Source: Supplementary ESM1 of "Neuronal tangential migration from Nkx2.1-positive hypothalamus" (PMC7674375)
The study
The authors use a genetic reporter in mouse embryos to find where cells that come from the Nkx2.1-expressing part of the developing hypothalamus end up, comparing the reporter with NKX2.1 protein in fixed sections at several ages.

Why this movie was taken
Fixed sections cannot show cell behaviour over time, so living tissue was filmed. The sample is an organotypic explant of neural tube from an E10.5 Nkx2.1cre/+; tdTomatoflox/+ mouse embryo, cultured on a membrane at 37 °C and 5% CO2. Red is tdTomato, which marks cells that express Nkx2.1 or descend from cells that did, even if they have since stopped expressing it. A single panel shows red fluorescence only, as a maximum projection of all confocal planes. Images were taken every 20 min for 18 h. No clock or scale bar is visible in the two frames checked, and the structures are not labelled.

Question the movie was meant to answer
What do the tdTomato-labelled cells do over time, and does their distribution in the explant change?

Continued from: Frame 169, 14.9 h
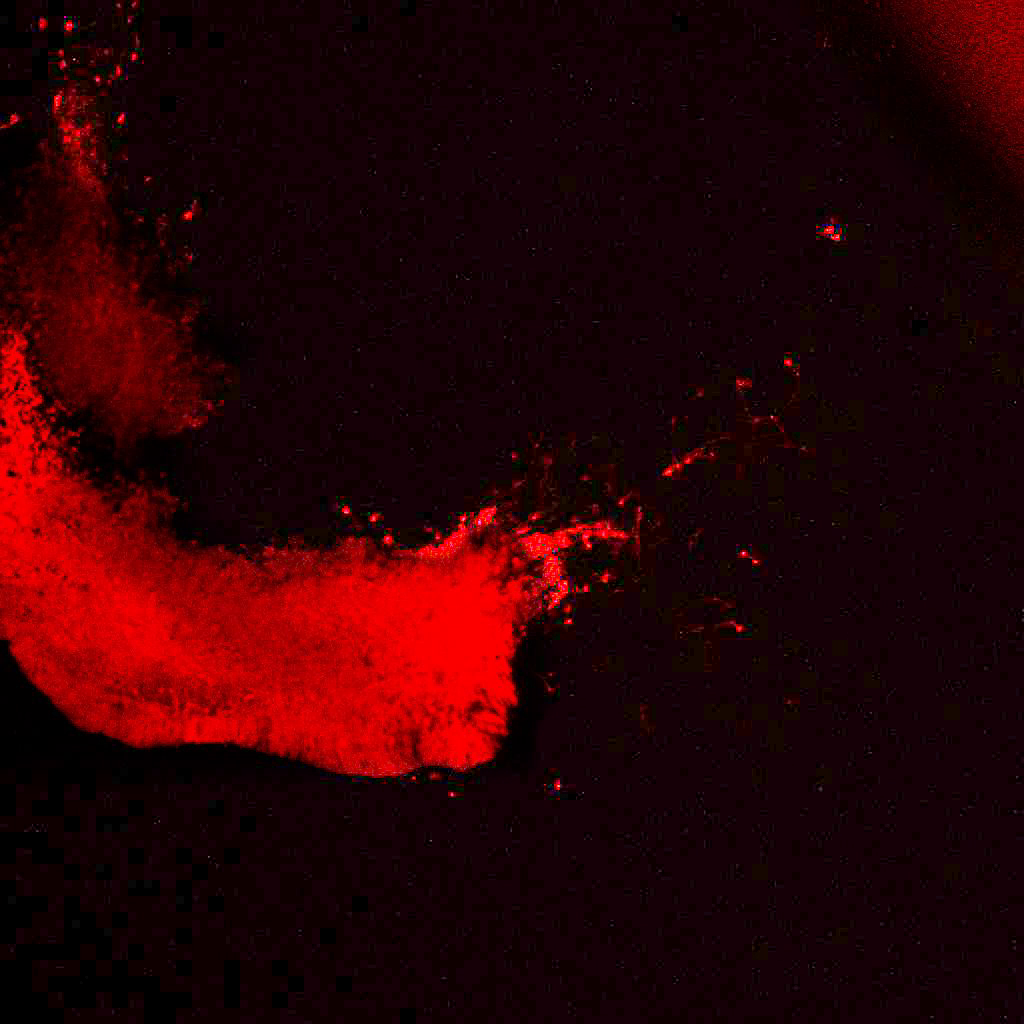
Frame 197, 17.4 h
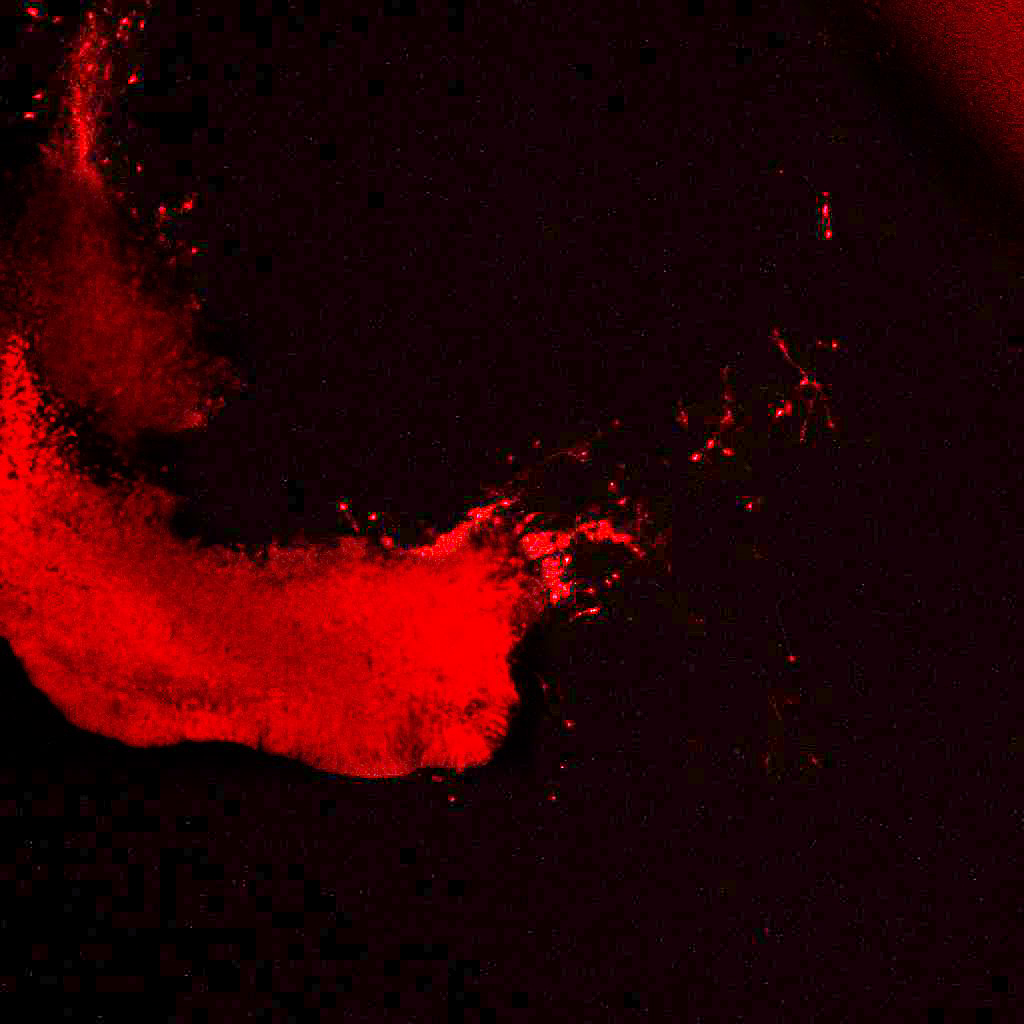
Dispersal continues as separate Nkx2.1-lineage cells, and some now move along similar paths. The cell on the diverging route turns along the band's cut end, advancing fastest at about 15.7–16.6 h with a long trailing process, then becomes faint. Another cell heads the same way by 16.9 h, so the two may share a substrate or cue, although neither is visibly in contact with the other.

The leader keeps its place but elongates at about 15.4–15.7 h, and from about 16.0 h it shows two compact bodies. The rear one stays while the front one edges outward, widening their spacing from about one and a half to two and a half cell widths by 17.4 h, still with a bright link. This makes fragmentation less likely and fits two daughters separating or one polarised, stretched cell. A faint line and speck lie ahead of the front body, perhaps a leading process. Cells in the second group advance only slightly but extend branched processes in several directions, probably probing before choosing a path, though early neuronal differentiation is possible.

The cluster's edge breaks into distinct cell bodies, while the distant tongue lengthens and brightens, consistent with cells streaming through it or tissue stretching. The main epithelium stays cohesive, so over 17 h labelled cells have spread from it chiefly by individual migration.

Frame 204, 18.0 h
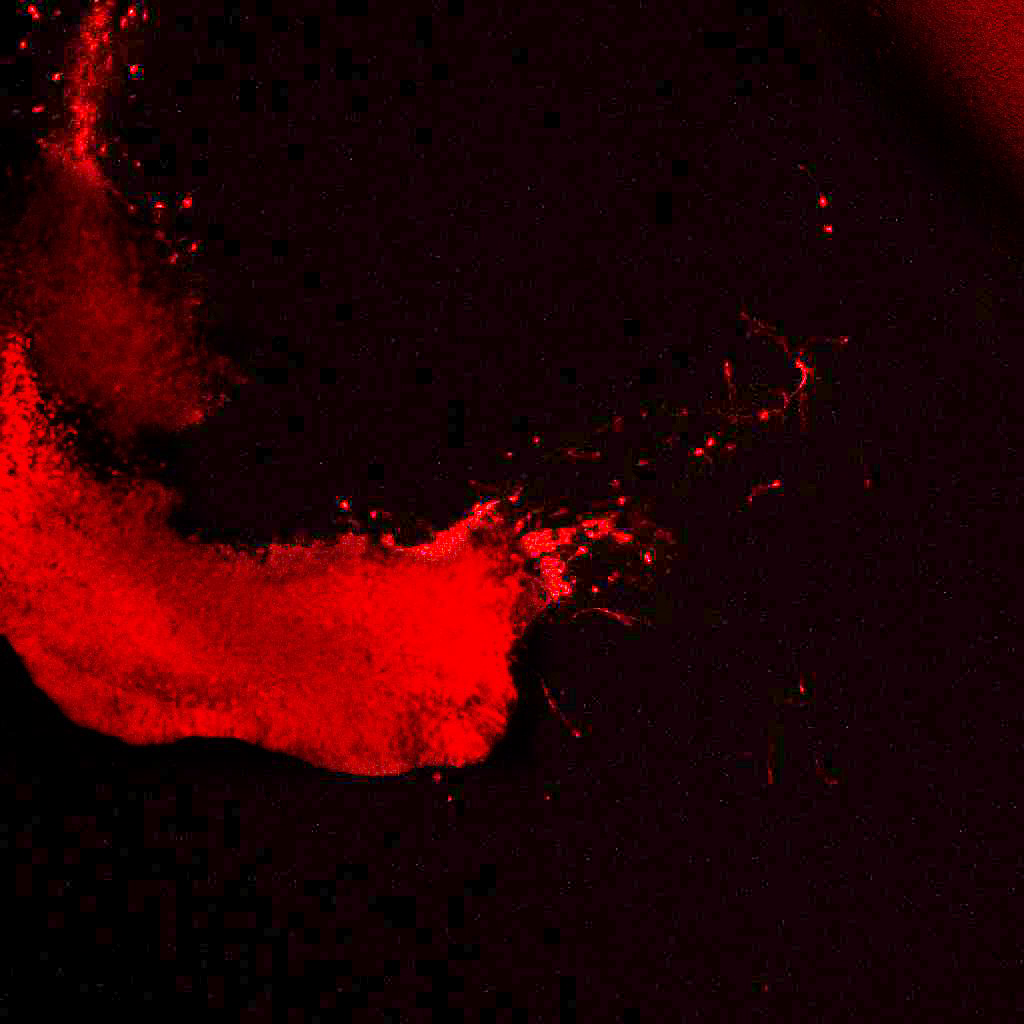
The Nkx2.1 lineage is still dispersing as individual motile cells when the recording ends. In the second group, the branched cell extends one process outward while its rearward branches shorten or fade, and its body shifts only slightly. Remodelling within 40 min favours exploratory probing over stable neurite growth, though it does not exclude a young neuron. The leader's spots lose their bright link but separate no further, and faint signal persists ahead of the front one. That makes two daughter cells somewhat more plausible, but a single stretched cell remains possible.

At the cluster's lower edge, a short cell lengthens sharply outward, and another slender cell or process extends beside the band's cut face. Beyond the cut end, several faint cells advance in a similar direction but not in step: the farthest moves about two cell widths in the first 20 min and less than one in the second, while a cell behind it does the reverse. The band barely moves, so this is not shared drift; the common direction suggests a shared substrate or cue, and the unequal timing fits cells that crawl intermittently on their own.

The neuroepithelium remains cohesive throughout. The movie supports emigration from the domain's edge, but cannot show whether these cells still express NKX2.1 or what they become.

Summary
Nkx2.1-lineage cells form a cohesive territory that sheds motile cells mainly from one corner. Cre recombination marks them permanently, so tdTomato follows them whether or not they still make NKX2.1. From other work, Shh, first from the prechordal mesoderm, induces and patterns this ventral region (PMC4285088), and newborn neurons leave the ventricular surface. Here the main epithelium keeps nearly the same outline for 18 h, its area changing by less than a tenth, probably held by adherens junctions. Until about 3 h, only cells at the ragged border and loose cluster rearrange. From about 3.3 h a leading cell advances, with a trailing process at 8.0 h that is gone by about 8.5 h, a pause to about 9.1 h, and its longest run from 10.4 h to 13.0 h, where it stops; a second group follows by 10.4 h. Between 12.5 and 14.9 h cells fan out along diverging routes, and by 18.0 h elongated and branched cells lie far beyond the cluster and past the band's cut end. Separately, the farthest distant cells shift outward from about 4 h, the dim patch near them brightens and spreads, and from about 10–12 h a strip between them grows into a bright tongue. In the isolated cells, the pauses, surges and changing processes fit active crawling, probably driven by cytoskeletal protrusion and contraction.

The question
Labelled cells loosen from the cluster, crawl individually and intermittently, and enter previously unlabelled area, so their distribution widens while the main band stays put; the labelled area beyond the cluster's tip rises more than twentyfold. The 0.0 and 3.1 h frames show outliers close to the cluster; those at 10.4, 14.9 and 18.0 h show progressive spread beside an almost unchanged band. The dim patch also widens, for reasons the movie cannot separate. The movie answers the question clearly for cell behaviour and distribution in the explant, but only partly for normal development. It shows neither current NKX2.1, final fate nor anatomical destination. Cutting may have provoked outgrowth, and some cells may be moving on the membrane instead of through neural tissue.

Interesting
1. Emigration from the band is concentrated at the cluster corner, while the smooth margin releases few cells. Local loss of adhesion, a guidance cue or cut damage could explain this. I am confident of the pattern, not the cause. Varying the cut position and staining for cadherins and laminin would help.

2. Travelling cells pause, surge and remodel branched processes, as migrating neurons do elsewhere (PMC7490296), but mesenchymal-like crawling is possible. The leader ends as two bodies that have been moving apart since about 16.0 h, perhaps after a division. I am fairly sure of the behaviour and unsure of identity. Post-film staining for doublecortin, SOX2 and NKX2.1, a nuclear marker, plus blocking myosin II, would test both identity and mechanism.

3. The dim patch becomes about half as bright again over the film, its inner edge advances by two to four cell widths and becomes fringed, and the tongue that joins it to the farthest cells lengthens and brightens to the end. This could be a second migratory stream, tissue stretching, or rising tdTomato after recent recombination; the slight fading of the main band argues against a general brightening of the recording. I am confident of the change but have low confidence in migration. Photoconvertible lineage labelling with a nuclear marker for all cells would separate these.

